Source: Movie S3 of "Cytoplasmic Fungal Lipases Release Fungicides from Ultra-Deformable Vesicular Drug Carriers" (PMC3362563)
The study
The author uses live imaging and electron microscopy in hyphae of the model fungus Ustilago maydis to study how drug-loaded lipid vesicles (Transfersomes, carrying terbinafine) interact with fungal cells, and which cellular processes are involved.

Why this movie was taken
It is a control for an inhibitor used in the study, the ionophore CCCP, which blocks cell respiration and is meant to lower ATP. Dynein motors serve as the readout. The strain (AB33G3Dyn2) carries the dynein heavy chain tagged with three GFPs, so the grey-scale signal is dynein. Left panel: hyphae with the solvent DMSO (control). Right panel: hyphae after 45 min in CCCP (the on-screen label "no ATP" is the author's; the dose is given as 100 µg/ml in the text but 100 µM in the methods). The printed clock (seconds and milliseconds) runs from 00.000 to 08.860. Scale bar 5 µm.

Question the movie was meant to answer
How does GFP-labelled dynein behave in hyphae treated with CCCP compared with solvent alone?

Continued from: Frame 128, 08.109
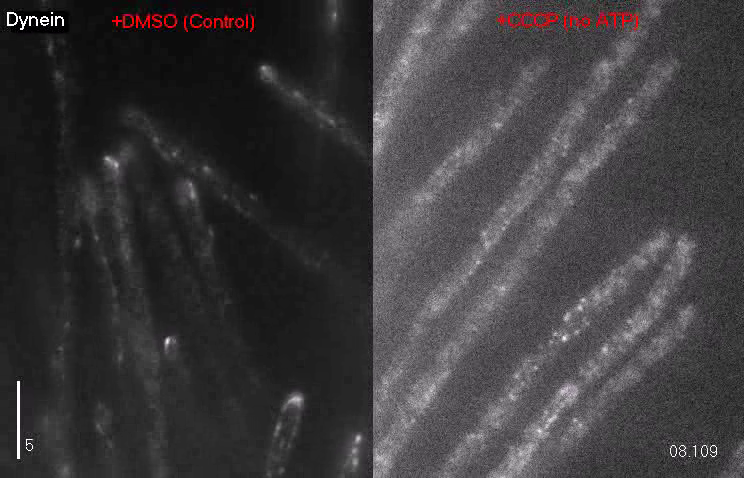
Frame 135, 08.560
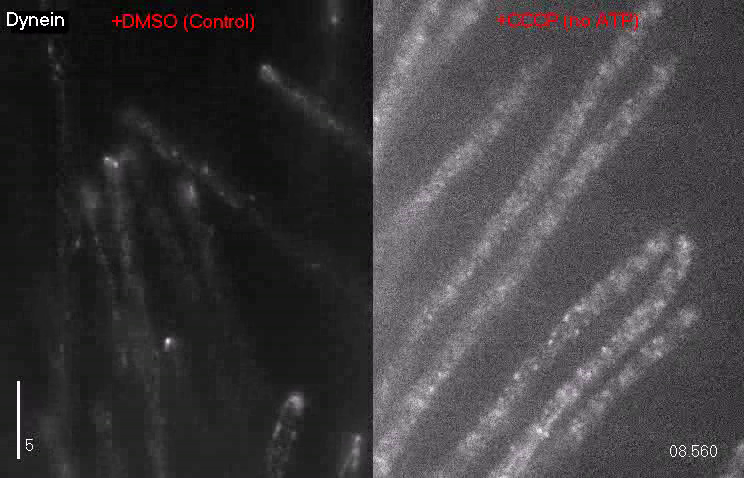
In CCCP, dynein still shows no directed transport over 0.45 s, time for about 0.6 µm in a control hypha. The row's rearmost landmark, fixed for over 3 s, is lost by 08.260, within one 0.15 s step, and the beads around the darker patch weaken with it. No punctum leaves that place, so unbinding, bleaching or a focus change is likelier than a run. The head fades but persists, and the spot about 0.9 µm behind it is the bead that settled there at about 07.06, not a motor that has travelled. The patch outline was short-lived, so my suggestion of dynein around an organelle now looks weak. Nearer the base of the neighbouring hypha, a bright spot appears without visible approach.

In solvent, dynein keeps its apical pools, including one apex resolved again into two spots. On the long, nearly straight hypha one punctum runs on by about 0.6 µm, and the other covers a similar distance and then stops. Most control hyphae dim together in the last 0.15 s, so their thinner shaft strings and softened subapical streak probably reflect focus or illumination as much as motor exchange. The compact low spot shows no run.

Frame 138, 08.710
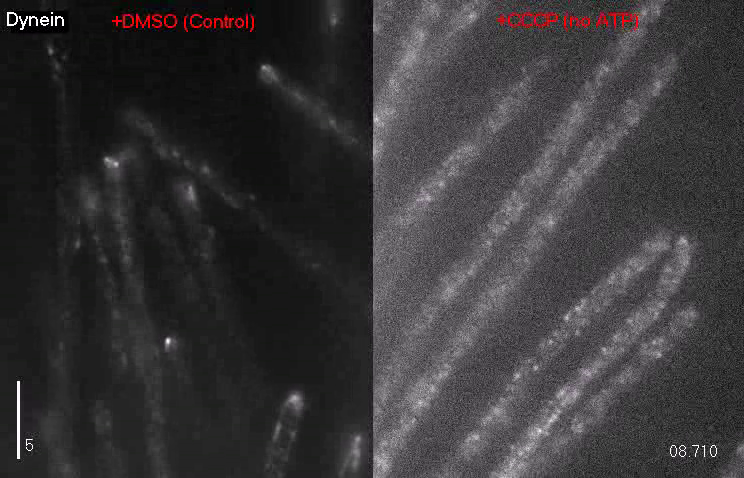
In CCCP, dynein remains held in place. This 0.15 s step allows only about 0.2 µm at the control speed, so it is a weak test, but the main puncta of the row keep their positions within that limit. The bright spot near the base of the neighbouring hypha loses prominence and becomes part of a beaded line along the shaft, probably several bound motor groups coming into similar focus on a microtubule rather than one group spreading out. Treated hyphae and the background between them dim together, so this is an illumination or focus change, not dynein release. No strong apical pool has formed.

In solvent, dynein keeps its apical pools, and the two spots at one apex join into a short bar again. That pair has now split and merged repeatedly without leaving, which fits motors retained on closely spaced plus ends, or focus shifts. The punctum running along the nearly straight hypha advances by another small step, while the other stays where it stopped. The oblique hypha's string becomes fuller.

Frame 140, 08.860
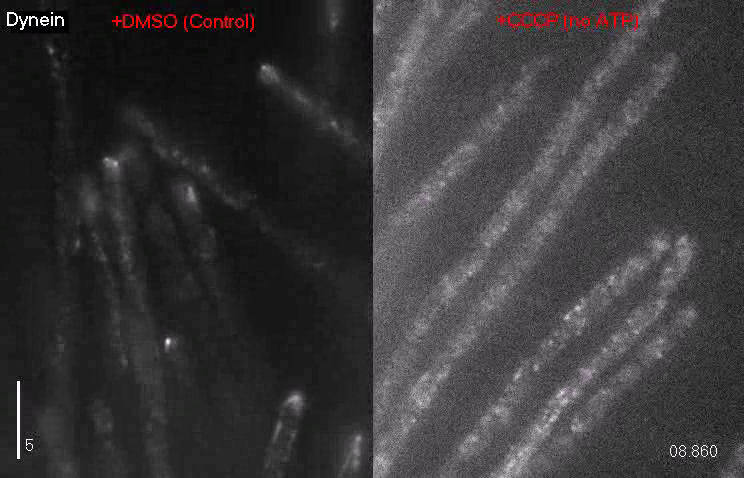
In CCCP, dynein ends the movie as it began, spread along the hyphae without directed transport or a strong apical pool. Puncta at the front of the row sharpen in place, and the spots further back keep their positions and spacing. In longer hyphae, a mid-shaft spot fades and a patch nearer the base brightens without visible approach, so focus or local binding is likelier than delivery. The punctum midway along one long hypha has now held the same place, within about 0.1 µm, from the first moment to the last.

In solvent, dynein keeps its tip pools, while the lines along neighbouring shafts sharpen and the oblique hypha's distal signal becomes more continuous. The compact low spot has crept about a micrometre toward its apex since the start.

At the 1.1 to 1.7 µm/s of most control runs, a motor could cover 10 to 15 µm in 8.86 s, so the treated cells' persistent landmarks support stalled dynein. Insufficient ATP is the probable cause, but ATP was not measured here, and CCCP may also acidify the cytoplasm. The control's clearest evidence is traced runs in both directions, together with its lasting tip pools.

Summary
In *Ustilago maydis* hyphae, kinesin-1 carries dynein to microtubule plus ends near the tip, where it gathers in a comet (PMC5476193), then walks back with cargo such as early endosomes. Both motors need ATP, so dynein's distribution and movement should reflect the cell's energy supply.

In solvent, dynein formed apical pools from 00.000 to 08.860 and ran along the shafts in both directions, mostly at 1.1 to 1.7 µm/s. A spot left one apical pool between 00.750 and about 02.1. Puncta moved toward the tip at 01.652–02.853 and 07.058–08.109. On the long, nearly straight hypha a punctum turned at about 02.1 and 04.2, then ran about 4 µm until 07.358, while another stayed paused on the same shaft until after 05.0.

After 45 min in CCCP, dynein was already spread along the hyphae as puncta and haze at 00.000, with few strong tip pools. Prominent puncta kept their places while flickering, including a mid-hypha spot from 00.000 to 08.860 and the row's rearmost landmark from about 05.1 until it was lost after 08.109. Two beads of the row shifted by about 0.4 µm between 06.458 and 07.058 and stopped. No sustained transport appeared and no tip pool formed. The movie shows neither the onset of this state nor recovery from it.

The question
The movie answers it well for bright dynein signals. Control dynein is enriched at most tips and travels; with CCCP it is spread and stationary. Position-against-time traces show sloping runs throughout the control and almost only fixed lines in CCCP. The same search found 30 moving segments in about 87 µm of control hypha but 10 in about 118 µm of treated hypha, all slow or near the noise. Test spots somewhat dimmer than the brightest treated punctum were recovered when made to move, but much fainter ones were missed, so dim runs could be hidden in the treated haze.

Low ATP is a likely cause: in the same fungus CCCP also cut random peroxisome motion by more than 98% (PMC4895713). ATP was not measured here, however, and CCCP may also acidify the cytoplasm. Each condition shows only a few hyphae. The treated panel's background rises over time, probably because its contrast was rescaled as the signal bleached, so brightness should not be compared between panels.

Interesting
First, the control's compact low spot creeps about 1 µm toward its apex between 00.000 and about 08.4, near 0.13 µm/s, and a subapical spot in another hypha moves tipward at about 0.09 µm/s after 01.2. That is about a tenth of the run speed and close to the 5.3 ± 2.6 µm/min of growing plus ends in another fungus (PMC4502552), so this is probably dynein riding growing microtubules. A third pool's bright spot instead slides back from its apex at about 0.6 µm/s at 00.600–02.4, perhaps on a shrinking plus end. My confidence is high for the shifts and moderate to low for the causes; co-imaging Peb1 (EB1) or tubulin would test them.

Second, one control punctum reverses. Endosomes in this fungus move both ways using kinesin-3 and dynein (PMC5476193), so this may be dynein on a cargo whose motors switch. Confidence is high for the turn at about 04.2, moderate that the earlier run was the same punctum, and low for the cargo; co-label endosomes.

Third, CCCP-treated dynein remains in puncta and beaded rows instead of becoming uniformly diffuse. Motors may stay bound to microtubules or cargo when energy is low. I am confident of the puncta but not of what holds them; co-label tubulin and endosomes, use FRAP, and add a microtubule-depolymerising drug. One treated apex stays somewhat brighter than its shaft, which may be retained plus-end dynein, residual ATP or simply focus; many tips and an ATP sensor, including after washout, would be needed.

